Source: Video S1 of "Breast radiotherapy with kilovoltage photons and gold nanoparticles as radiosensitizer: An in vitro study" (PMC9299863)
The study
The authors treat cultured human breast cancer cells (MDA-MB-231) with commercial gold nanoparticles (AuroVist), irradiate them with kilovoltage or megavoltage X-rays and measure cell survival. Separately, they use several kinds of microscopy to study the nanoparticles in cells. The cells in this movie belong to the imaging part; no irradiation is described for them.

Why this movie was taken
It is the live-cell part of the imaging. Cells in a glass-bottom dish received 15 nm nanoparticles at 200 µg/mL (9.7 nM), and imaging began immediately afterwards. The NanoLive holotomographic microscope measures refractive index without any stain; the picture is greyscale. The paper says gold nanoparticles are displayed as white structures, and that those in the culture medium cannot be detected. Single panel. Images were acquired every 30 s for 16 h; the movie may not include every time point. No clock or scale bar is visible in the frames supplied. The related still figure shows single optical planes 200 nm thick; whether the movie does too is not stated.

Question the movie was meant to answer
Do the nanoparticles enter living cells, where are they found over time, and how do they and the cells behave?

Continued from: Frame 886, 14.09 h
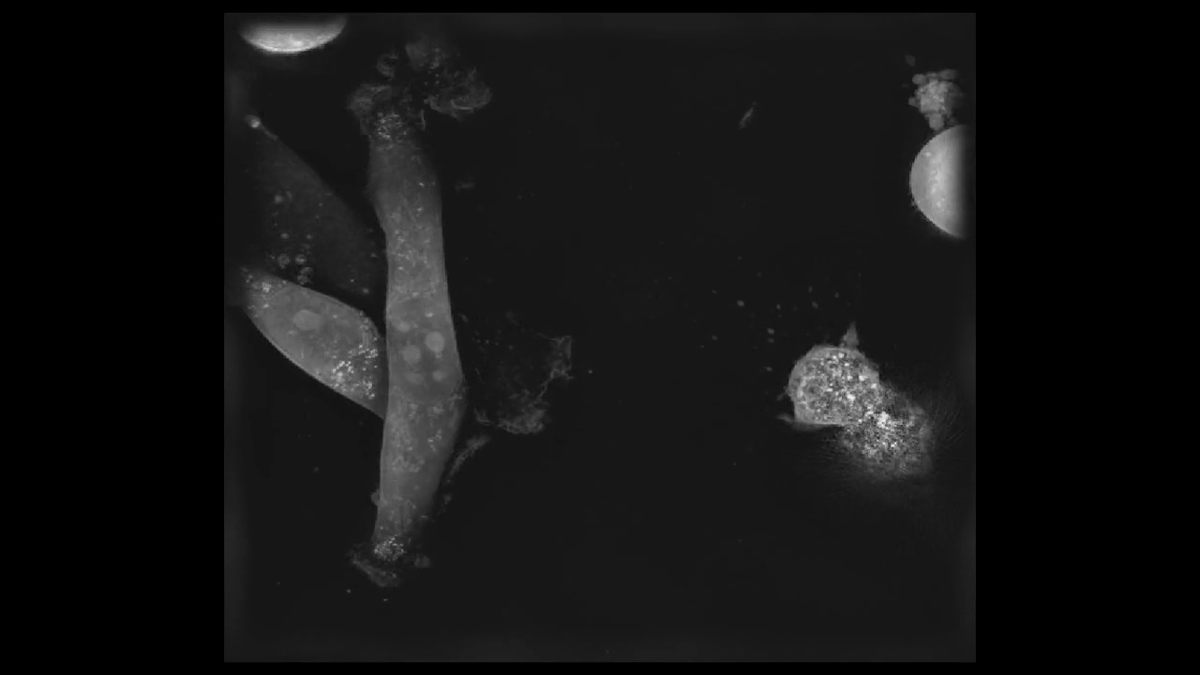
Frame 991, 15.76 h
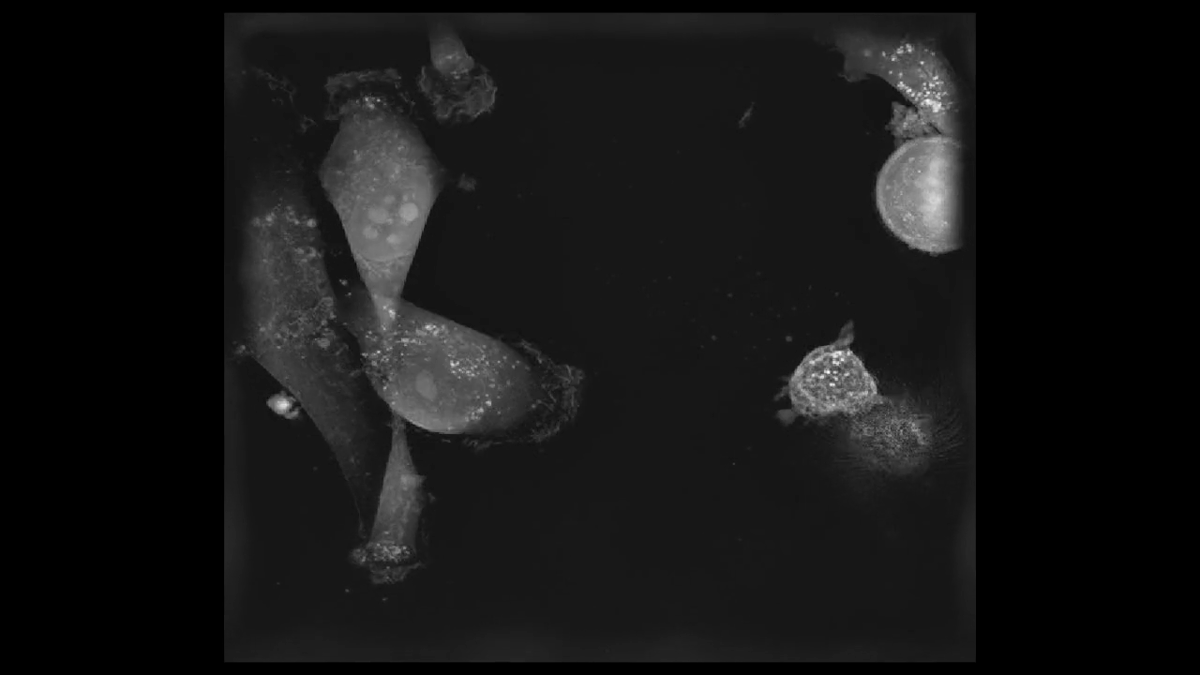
The granule-rich cell crawls beneath or over the lower daughter, behind the broad lamella it had already pushed out beyond her. Its granules enter the lamella in number by 14.93 h, the nucleus crosses between about 15.20 and 15.47 h, and by 15.76 h its body lies on the far side. Actin-driven advance followed by contractile nuclear pulling fits this order.

The lower daughter shifts its nucleus toward its upper front as its middle thins, probably by contractility. Its ruffling lower end stays anchored; continuity through the overlap is unresolved.

The dim sheet becomes a neighbouring cell with ring-shaped vesicles, perhaps endosomes or macropinosomes.

The rounder cell's lobes pinch into touching bodies by 14.93 h but neither respreads nor shows a clear nucleus, unlike the spindle cell's daughters within an hour. This weakens normal division as the explanation. The lower body fades abruptly, within about a minute near 15.75 h, which suggests that it shifted out of the imaged depth.

The crossing cell's granules, and those in a newcomer beside the apoptotic remnant, could be gold-loaded endolysosomes, but lack a baseline. The domed cell at the edge stays rounded. Near the movie's end, uptake is plausible, not demonstrated.

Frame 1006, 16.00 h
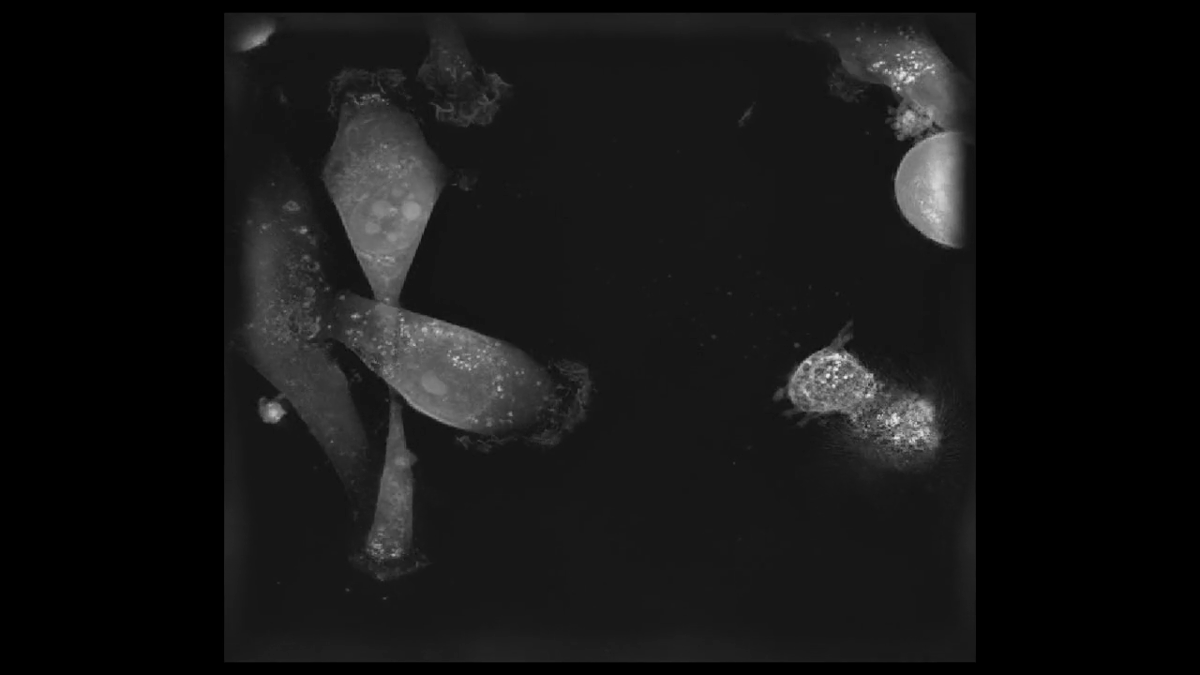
The rounder cell's lower body is still there: it returns to view abruptly between about 15.82 and 15.86 h, full of coarse bright granules. That is too fast for gold loading, so the body probably moved back into the imaged depth, supporting the earlier suspicion of defocus. Both lobes remain granular, joined or touching, without respreading or clear nuclei, so failed division and death remain possible.

The crossing cell keeps ruffling ahead while its rear draws into a granule-containing tail contacting the ring-vesicle neighbour, as expected when actin-driven advance outpaces rear release. A faint strip through the overlap suggests that the lower daughter is still continuous, its middle stretched thin. The neighbour's rings become clearer and more spread out, compatible with macropinosomes. The newcomer beside the apoptotic remnant opens new ruffles, and the domed cell beside it is still rounded.

After 16 h, many cells remain motile and granule-rich; perinuclear or rear clusters could be gold-loaded endolysosomes, but redistribution, division and focal depth prevent this movie alone from proving uptake.

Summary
These breast cancer cells crawl by coupling actin-rich ruffling fronts to contraction and rear release, while their dense granules follow changes in polarity. From 0 to 5 h, lamellae spread and fill with granules, and tails and tethers stretch and then recoil; compact cells brighten and spread cells dim within minutes. Short-lived low-index vacuoles form behind one cell's ruffles (4.84–5.4 h), as macropinocytosis would produce. The spindle cell ruffles at competing ends, rounds by 5.03 h and divides at 5.73 h. Its daughters regain nuclear outlines by about 6.3 h, then flatten and recover polarity by 9.03 h, and are visibly separated at 12.51 h.

The rounder cell repeatedly clusters and scatters granules beside its nucleus. Its nuclear region brightens sharply at 9.5–9.9 h and vacuoles fill its cytoplasm from about 10.2 h; it then contracts, becomes two-lobed by 14.09 h and has not respread at 16.00 h, so failed division and death remain possible. Another cell blebs and condenses around 12.5–14 h, probably by apoptosis. Other cells still crawl and ruffle at 16.00 h, one crossing the lower daughter.

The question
Partly. The movie answers well how the cells behave: most stay motile, and one divides after exposure. It shows where dense granules lie: at cell ends, around nuclei and in rear tails (0.00, 3.44, 5.73 h), moving with polarity and partitioned at division. It does not show that these are gold or that gold entered. Bright granules are abundant at 0.00 h, when lipid droplets, which also stand out by refractive index (PMC6922317), could supply them. In the rounder cell their area rises only about 30% by 8–9 h and was briefly higher near 2 h; in the spindle cell's daughters it falls by more than half between about 7 and 10.3 h as they flatten. Granule-rich cells at 16.00 h include late arrivals without a baseline. The rounder cell's coarser clusters are the best candidates for gold-loaded endolysosomes, but merging, compaction and focal depth could explain them. An untreated control and gold-specific or lysosomal labelling are needed.

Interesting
The spindle cell showed two rounded nuclear outlines (3.96 h) yet divided with one pair of chromosome masses (5.73 h), and its daughters have large nuclei with several nucleoli. Two nuclei may have shared one spindle, giving daughters with raised ploidy. Confidence is low, since one deeply cleft nucleus fits too: a single oval outline was seen at about 3.3 h. Live DNA and centrosome labels with ploidy measurement would test it.

The brightest clump went to one daughter (5.73–7.02 h), then dispersed. The asymmetry is clear, but one division cannot show whether it is regulated or chance. If such clumps hold gold, sister cells could differ in radiosensitization. Following many divisions with LysoTracker and measuring gold per daughter would test this.

The rounder cell stopped ruffling as its nuclear region brightened (9.5–9.9 h), then vacuolated (from 10.2 h) and later became two-lobed (14.09–16.00 h). This could be stress, death or aberrant division; the sequence is clear, the cause unknown. Caspase, membrane-integrity and histone reporters, with gold-free and low-light controls, would separate these.

